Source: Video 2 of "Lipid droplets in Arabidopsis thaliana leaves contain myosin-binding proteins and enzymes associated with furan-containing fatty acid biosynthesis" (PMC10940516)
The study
The authors isolate lipid droplets (oil-storage organelles) from Arabidopsis leaves, catalogue their proteins, check where selected candidates sit in leaf cells, and look at how the droplets behave inside living cells.

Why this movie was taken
It is part of the live imaging of lipid droplets alongside other cell structures. It shows epidermal cells of a Nicotiana benthamiana leaf transiently co-expressing two markers after Agrobacterium infiltration: α-DOX1-RFP for lipid droplets and mCherry-HDEL for the endoplasmic reticulum (ER). Leaves were soaked in 3 mM mevalonate for 1 day to induce droplets and observed two days after infiltration. Both markers are recorded together through one red filter on a fluorescence microscope, so colour does not separate them; the authors define punctate structures as lipid droplets and network structures as ER. Single panel, with black bands above and below. A white scale bar is at lower right, but its length is not given in the text available; no clock is printed and the frame interval is not stated. Many frames in the file are repeats.

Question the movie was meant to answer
How do lipid droplets behave over time in relation to the ER?

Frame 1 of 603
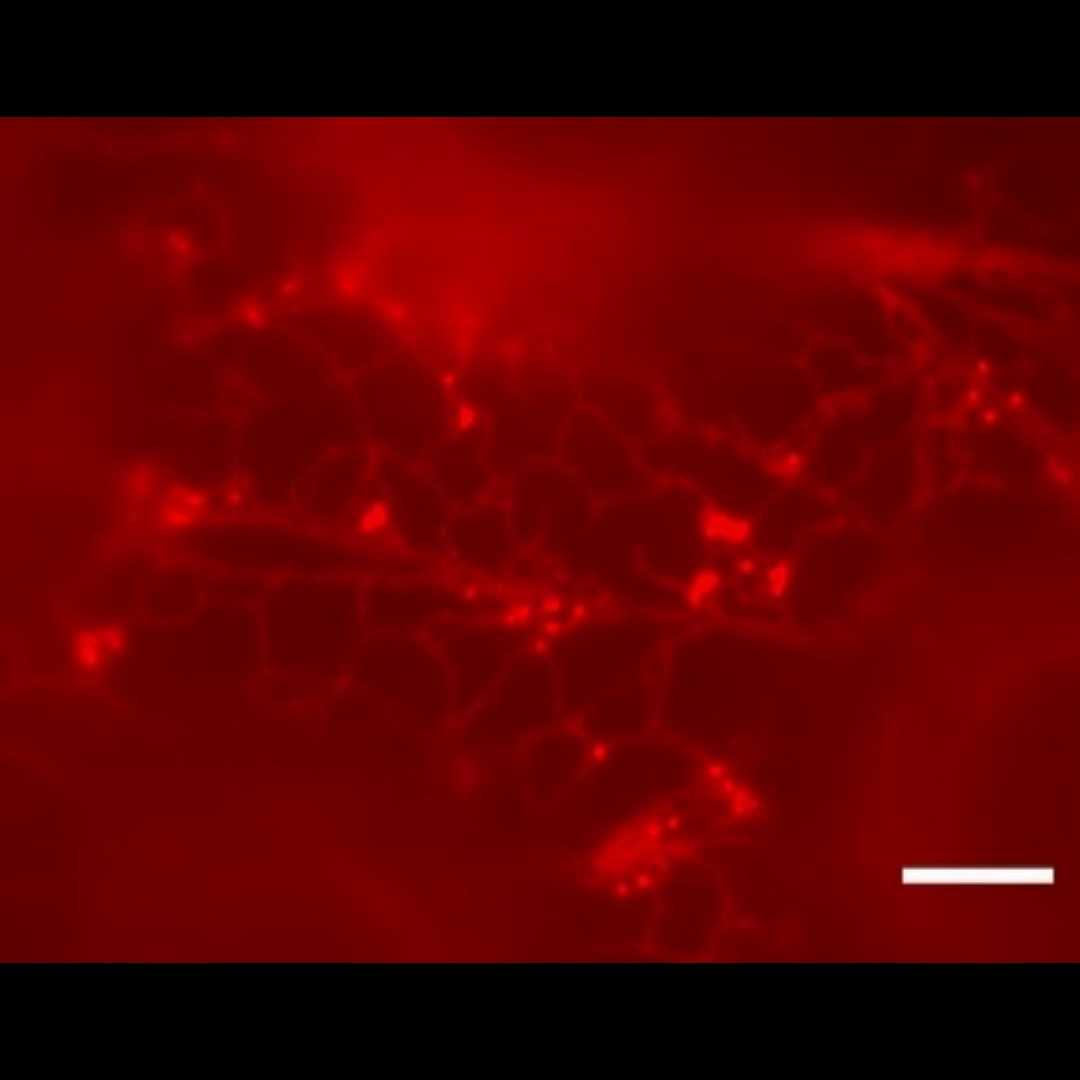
The cortical cytoplasm of a leaf epidermal cell, a thin layer that the large vacuole normally presses against the wall, holds an ER network dotted with lipid droplets. mCherry-HDEL fills the ER lumen and outlines tubules joined at three-way junctions into open polygons, while α-DOX1-RFP marks the droplet surface. In other work, droplets form when neutral lipid collects between the leaflets of the ER membrane and buds toward the cytosol, and actin with myosin XI drives both ER remodelling and organelle streaming. Mevalonate feeds isoprenoid synthesis, so the induced droplets probably store sterol esters. The movie asks whether droplets stay with the ER, travel along it or move independently.

At the start, the ER is an intact polygonal network crossed by thicker strands, probably bundled ER in streaming lanes, and one short tubule appears to end freely, as growing or retracting tubules do. Droplets are distributed unevenly: a group of separate puncta lies on the central strand, others crowd at the network's edge, and a single one sits on a tubule below. Larger irregular bright bodies are probably unresolved droplet clusters, although dense ER could look the same because both markers share one channel. Overlap here shows proximity, not attachment; shared movement would be stronger evidence.

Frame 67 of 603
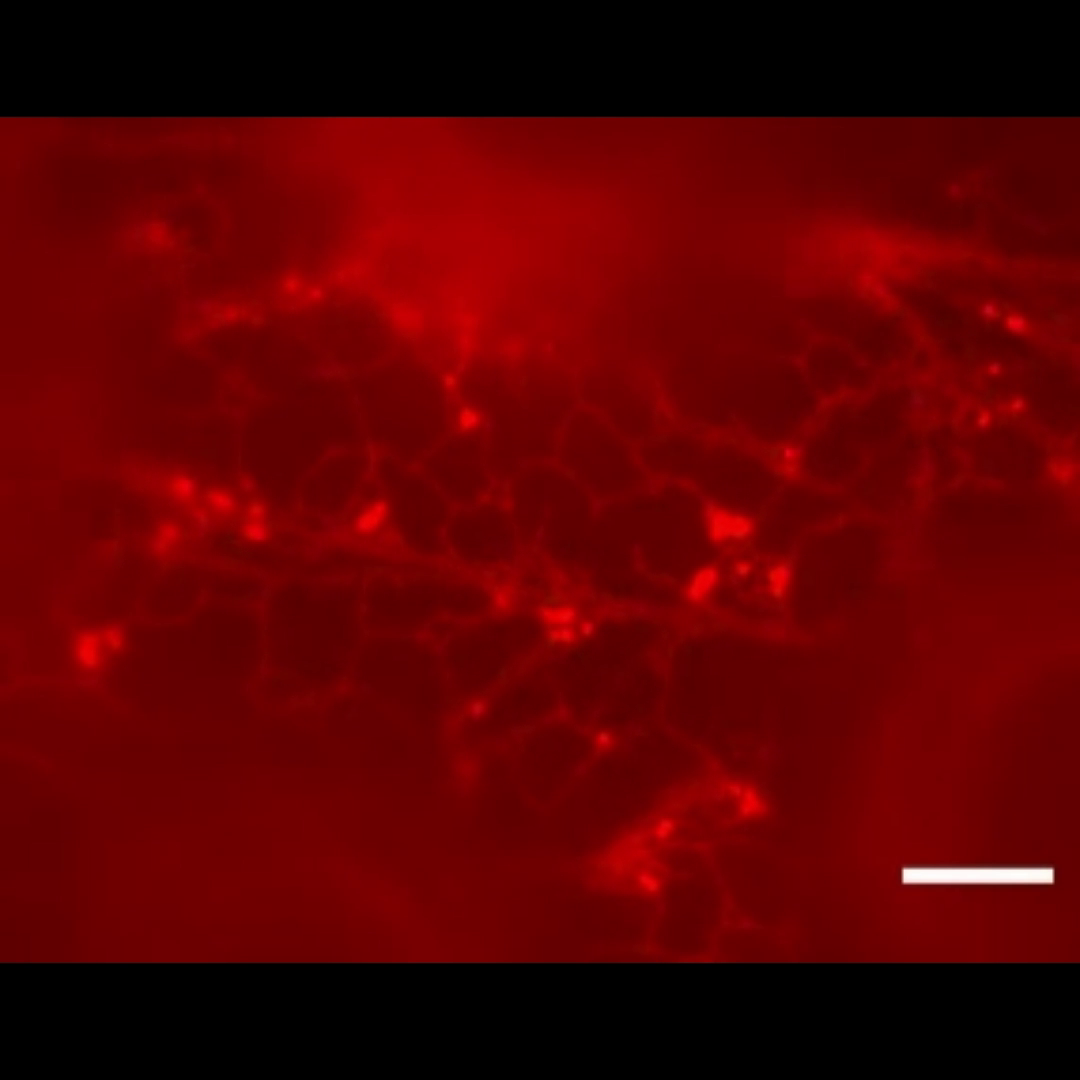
Some lipid droplets are now being carried along the ER while others stay parked. One lingers at the lower edge of the central group, then breaks away abruptly down an oblique ER tubule that was already there, and slows as it nears the next junction. Following an existing tubule is better evidence of ER association than the earlier overlap, though an actin track beside the tubule could guide it equally well. The droplets it leaves behind draw together, from separate puncta into two tightly stacked bodies.

The crowded mass at one end of the thick strand loosens into separate droplets that shift inward along it, supporting the cluster reading there. At the opposite, far edge of the network, a pair enters along a strand, heading the other way. Such opposed movements beside nearly motionless large bodies argue against whole-sample drift and fit local transport, probably by myosin XI, with some droplets tethered.

Most ER polygons keep their shape, so droplets can travel without wholesale network rearrangement. Below the central strand, however, tubules reposition around a lone droplet that shifts only slightly, possibly because it moves with its tubule.

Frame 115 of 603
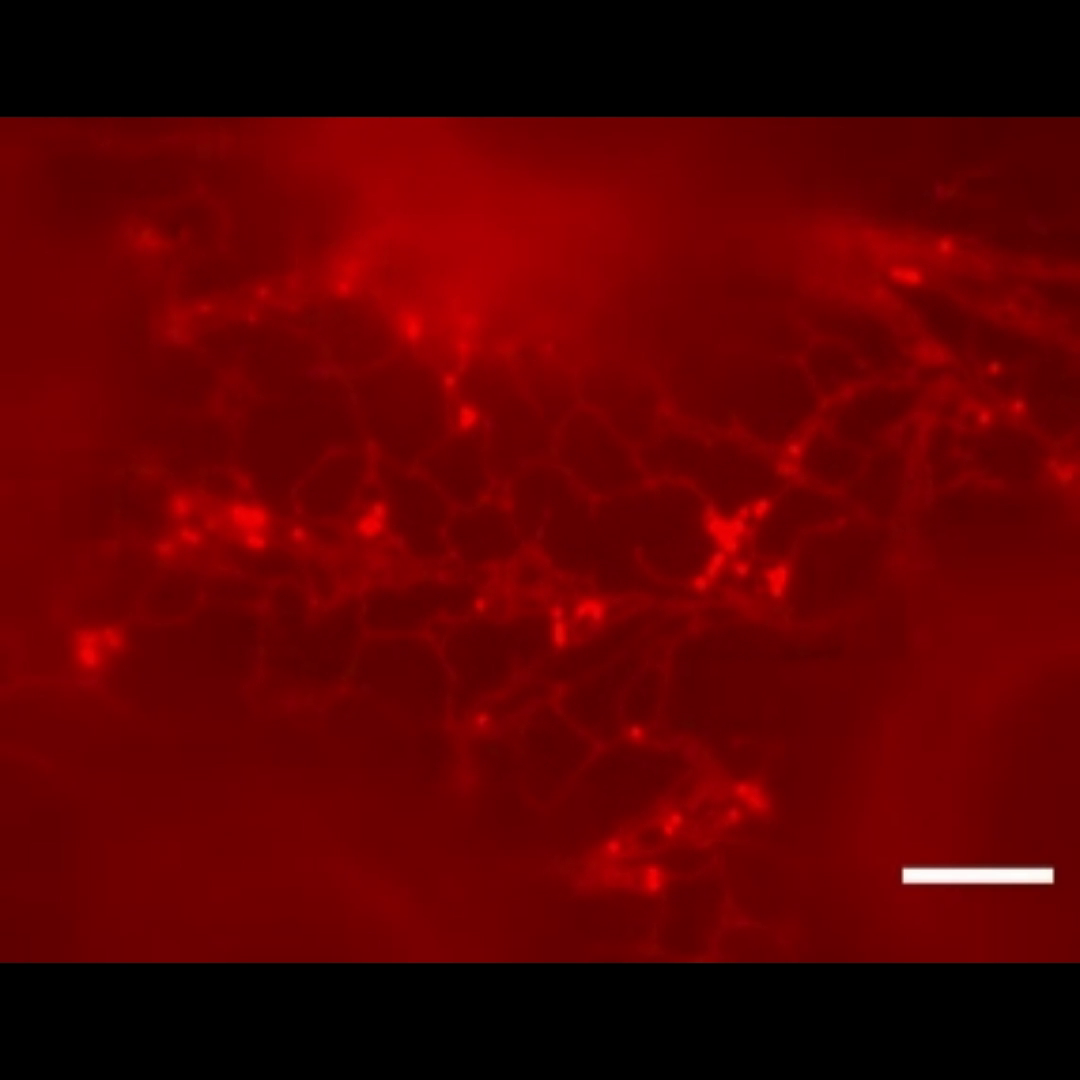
Lipid droplet clusters are rearranging while neighbouring droplets travel at their own speeds. Beside the central strand, two large bodies that were parked become linked by a chain of small puncta, and the upper one then extends an arm of puncta along an ER strand toward the next junction. This supports reading them as clusters of mobile droplets rather than dense ER, probably with droplets pulled along by motors on actin.

At the network's far edge, the travelling pair closes up into one unresolved body. It nearly pauses, then speeds up inward, while another droplet on a neighbouring strand keeps moving. Three droplets nearby stay parked. Such independent stop-and-go motion fits intermittent motor engagement or tethering better than passive bulk flow.

Part of the thick central strand opens into finer ER mesh, and tubules below it shift again. The lone droplet there now appears to have moved past a junction, weakening the idea that it only rides with its tubule. The droplet on the oblique tubule has almost stopped.

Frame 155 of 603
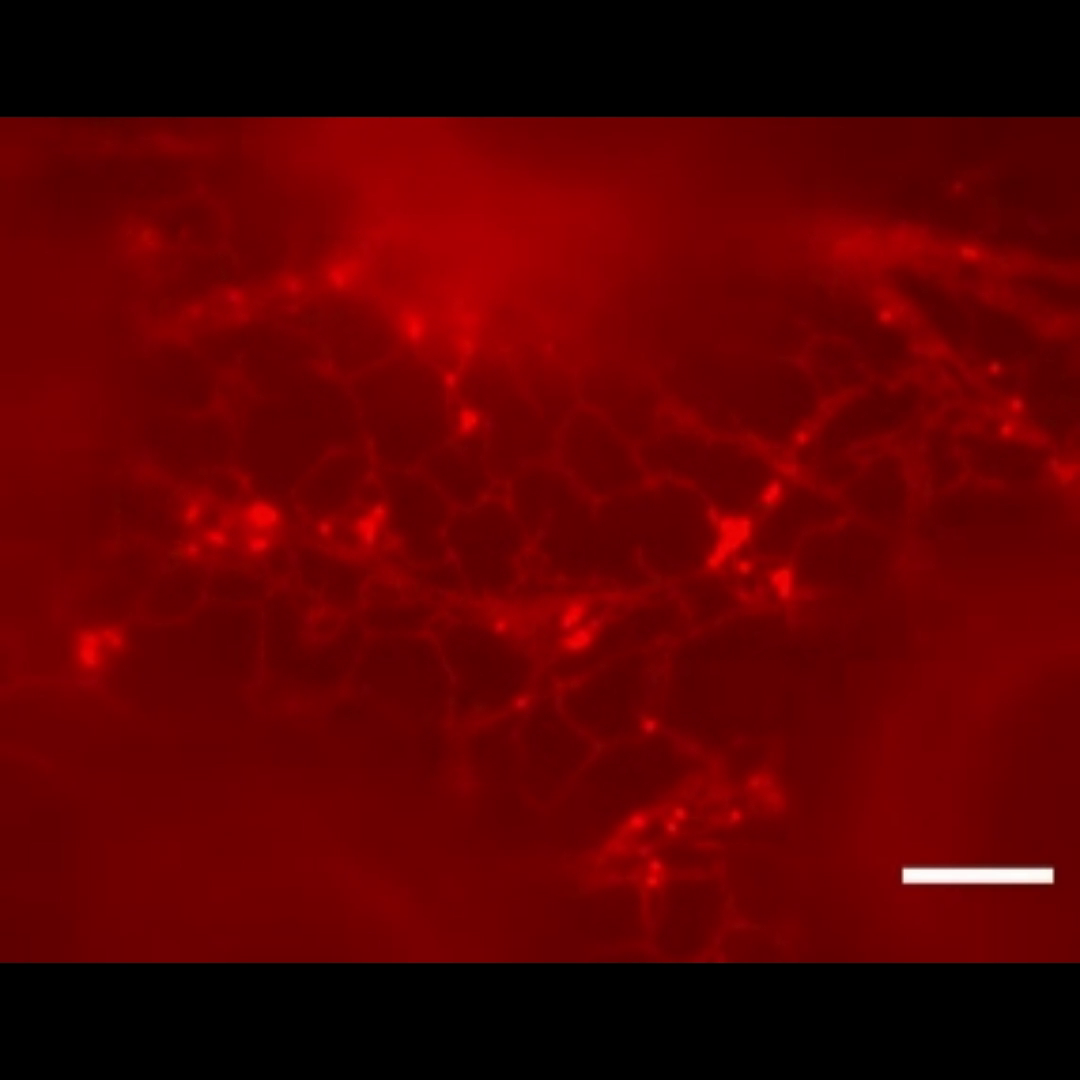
The droplet that had nearly stopped at the end of the oblique ER tubule now reverses, creeping and then accelerating back toward the central group. A reversal argues against simple streaming and could reflect engagement with an oppositely oriented actin filament. It does not retrace its outward path, however: the tubules beneath the group reposition as it travels, and its return lies progressively to one side of that path while it stays on ER. A shifting tubule may therefore carry the droplet, which fits association without proving attachment.

The central group contracts into one compact body, then resolves into two elongated ones, so crowding here is reversible and need not mean fusion. The cluster's arm of puncta pulls away from the main body and advances along the ER strand, as expected if its leading droplets are transported.

Near the far edge, another droplet enters and slows as it moves inward, while most large clusters elsewhere remain parked.

The ER also reverses: mesh around the central group gathers back into a thicker strand, and a nearby tubule loop appears to tighten, while many polygons persist. Actomyosin probably drives both remodelling and droplet transport.

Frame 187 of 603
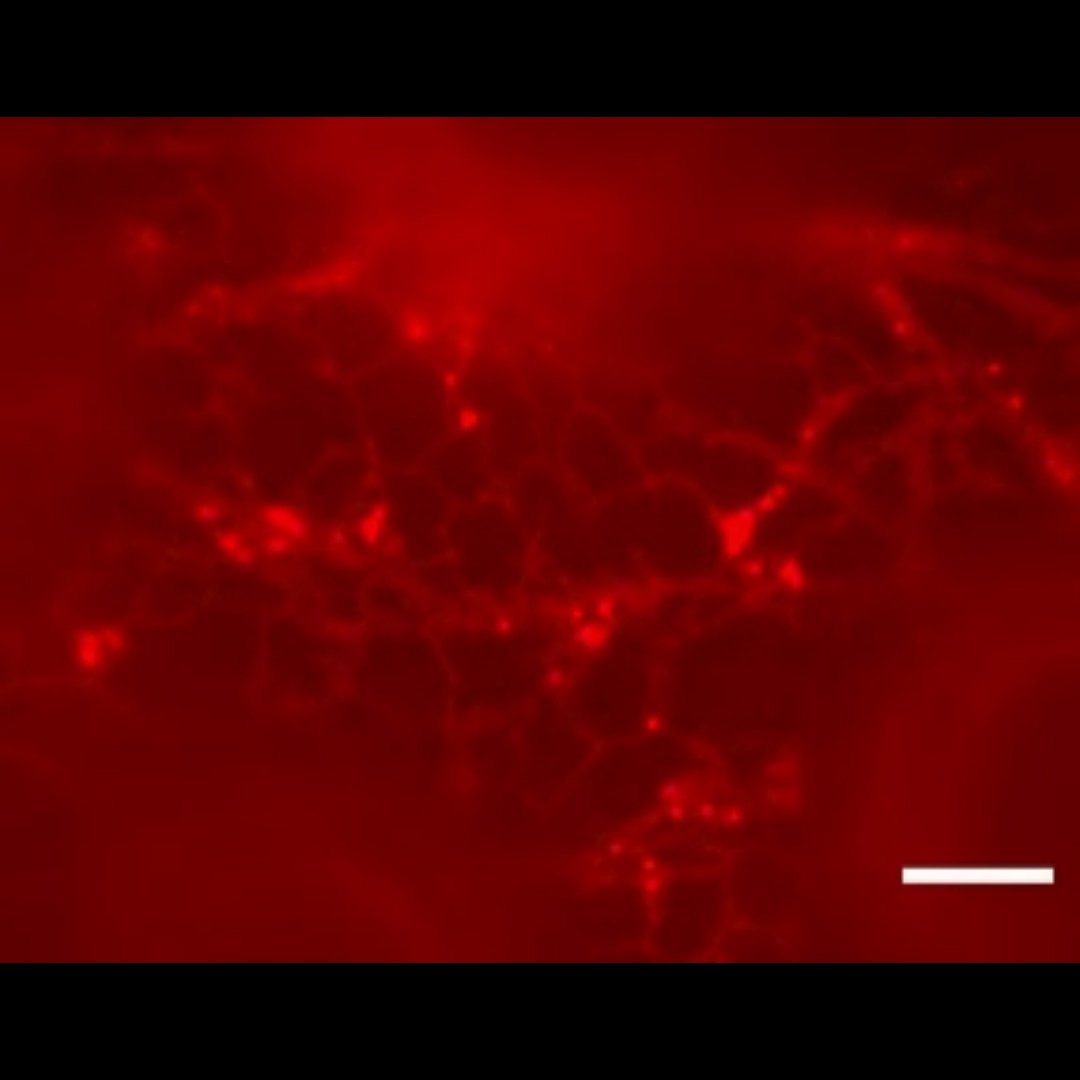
Several parked lipid droplet clusters are loosening and exchanging neighbours, so parking looks like temporary capture rather than permanent anchoring. Below the network, droplets already resolved as separate puncta drift apart into two groups, with ER tubules visible between them. The central group's two elongated bodies break into several puncta, again showing that crowding there was not fusion.

The returning droplet keeps creeping toward the central group and gains speed only at the end. The ER around it shifts too, so riding a moving tubule remains as plausible as motor transport along one. Near the far edge, the droplet that had slowed resumes steady inward travel, while one on a neighbouring strand edges the opposite way, probably on separate actin tracks. One of the three droplets parked there leaves the other two and moves outward to a body at the edge, so even neighbours are released independently. The arm of puncta stretches back until it touches its parent body.

On the opposite side, a large cluster stretches toward a neighbour that stays put. Other bodies and many ER polygons hardly move, arguing against drift and fitting local pulling forces, probably actomyosin.

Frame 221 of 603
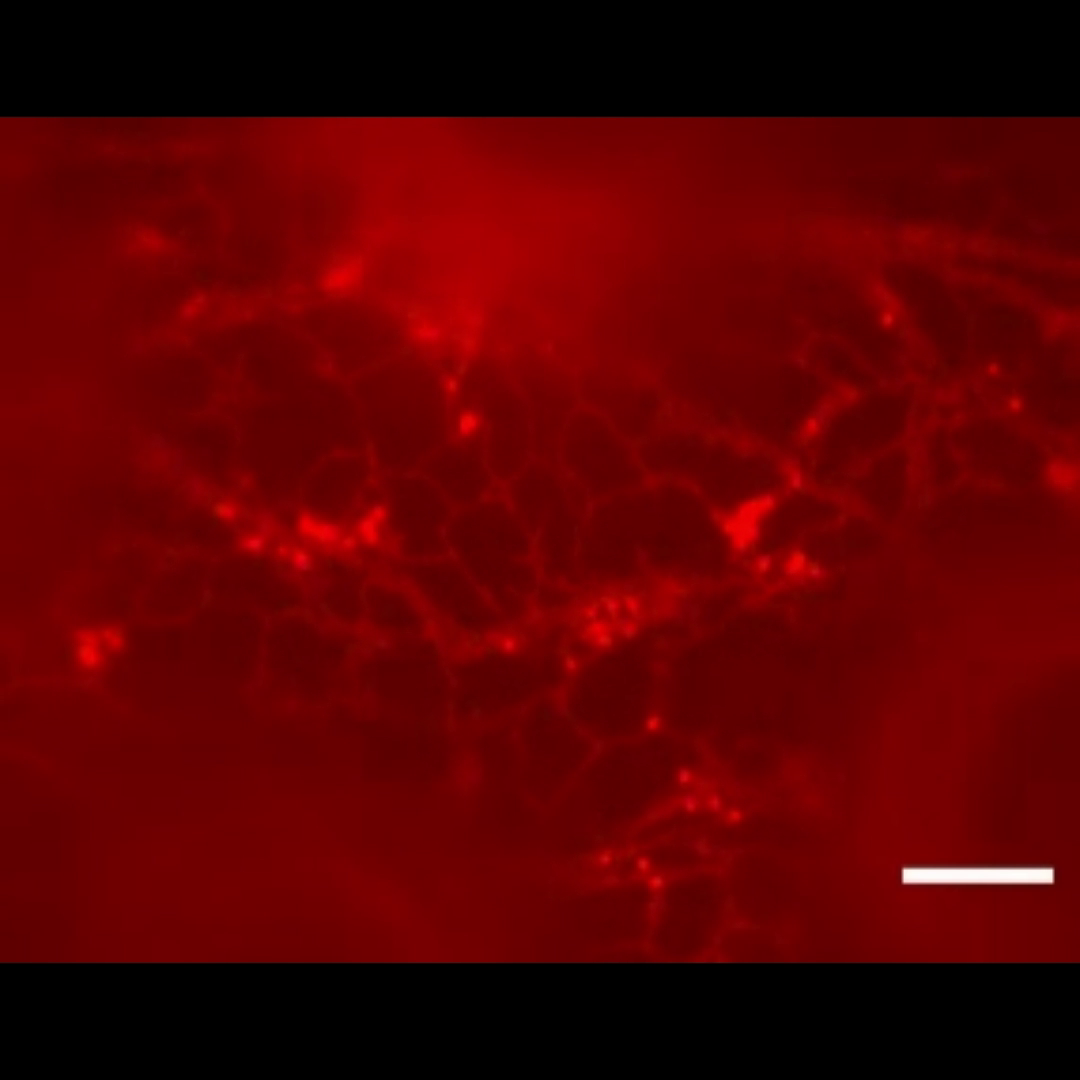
Lipid droplet clusters now move as loose convoys while the ER beneath them is remodelled. The large cluster that was stretching toward its stationary neighbour keeps advancing steadily, with its surrounding puncta, until the two nearly touch. Small droplets in it change places, so this is probably gathering along a shared track rather than fusion.

Beneath that cluster, ER mesh gathers into a thick oblique strand leading to the central one. A droplet near their meeting point shifts sideways with the strand. This shared displacement is stronger evidence of ER association than overlap, although actin bundles could be drawing both along.

The central group spreads further into many separate puncta, and the returning droplet edges closer to it. The arm of puncta divides: its leading droplet goes on to the next ER junction and stops there, while the rest draws back into the parent body, so adjacent droplets on one strand move in opposite directions. Below, the clusters resolve into distinct droplets, while a fainter neighbour fades, possibly by leaving focus.

The lone droplet on its tubule and a pair near the far edge stay parked, so the forces remain local, probably actomyosin.

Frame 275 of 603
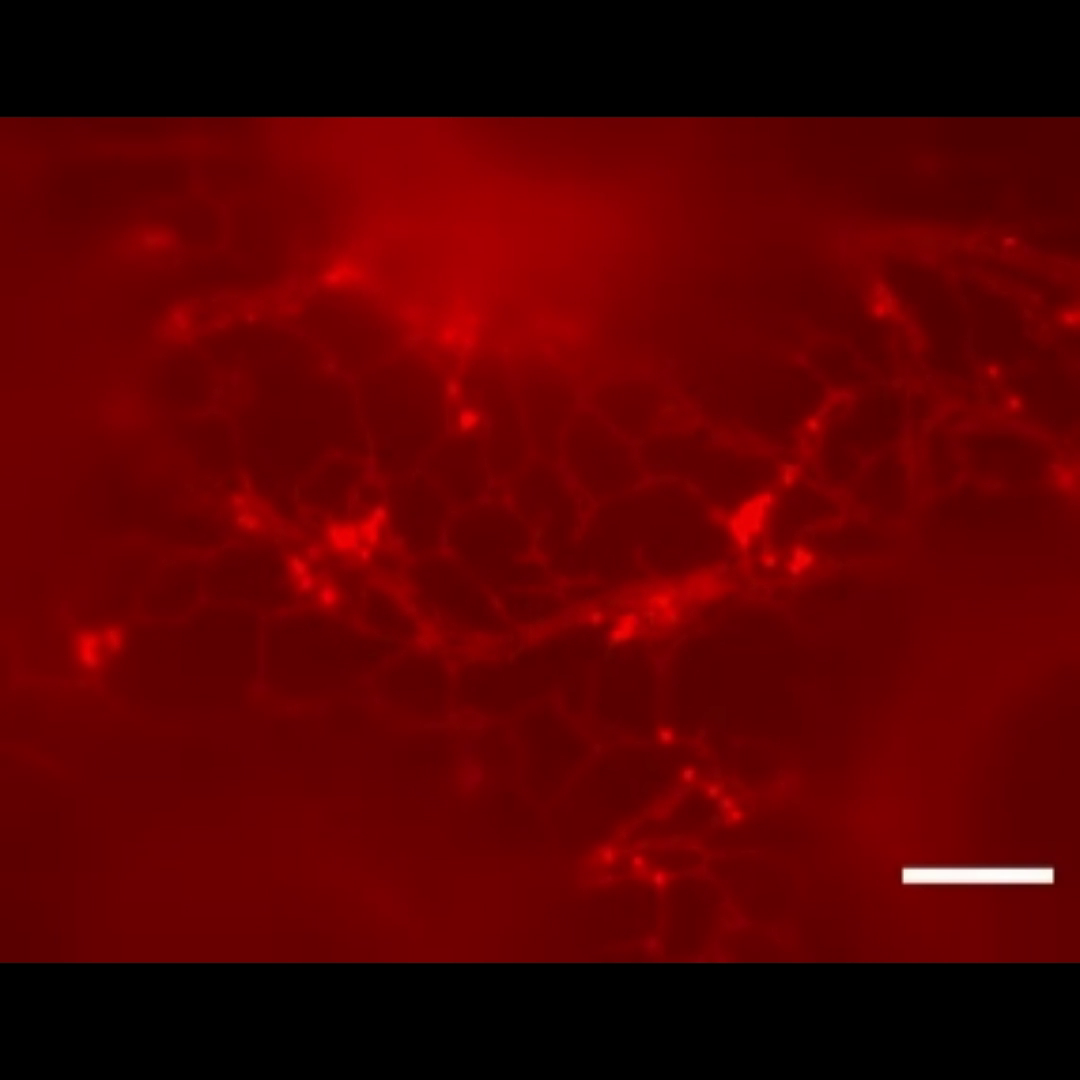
Lipid droplets are gathering onto the central strand again as its ER mesh consolidates into a thick, smooth cable. The central group, loose at first, draws into compact, elongated bodies and slides a short way along the cable. The droplet just below it, probably the returning one, joins it, while a droplet trailing on the same strand creeps and then accelerates toward it. Spreading and gathering therefore alternate. Actomyosin bundling could drive both the cable and the convoy, although actin is not labelled.

The ER tubule beside the joining droplet shifts in the same direction, and its polygon narrows. This shared movement again favours ER association without proving attachment.

The opposite cluster loosens: several puncta separate from its main body and descend toward the oblique strand, so its earlier gathering was not fusion. At the far edge, another droplet enters late and moves inward at a fairly steady pace past a parked pair, keeping transport local and individual.

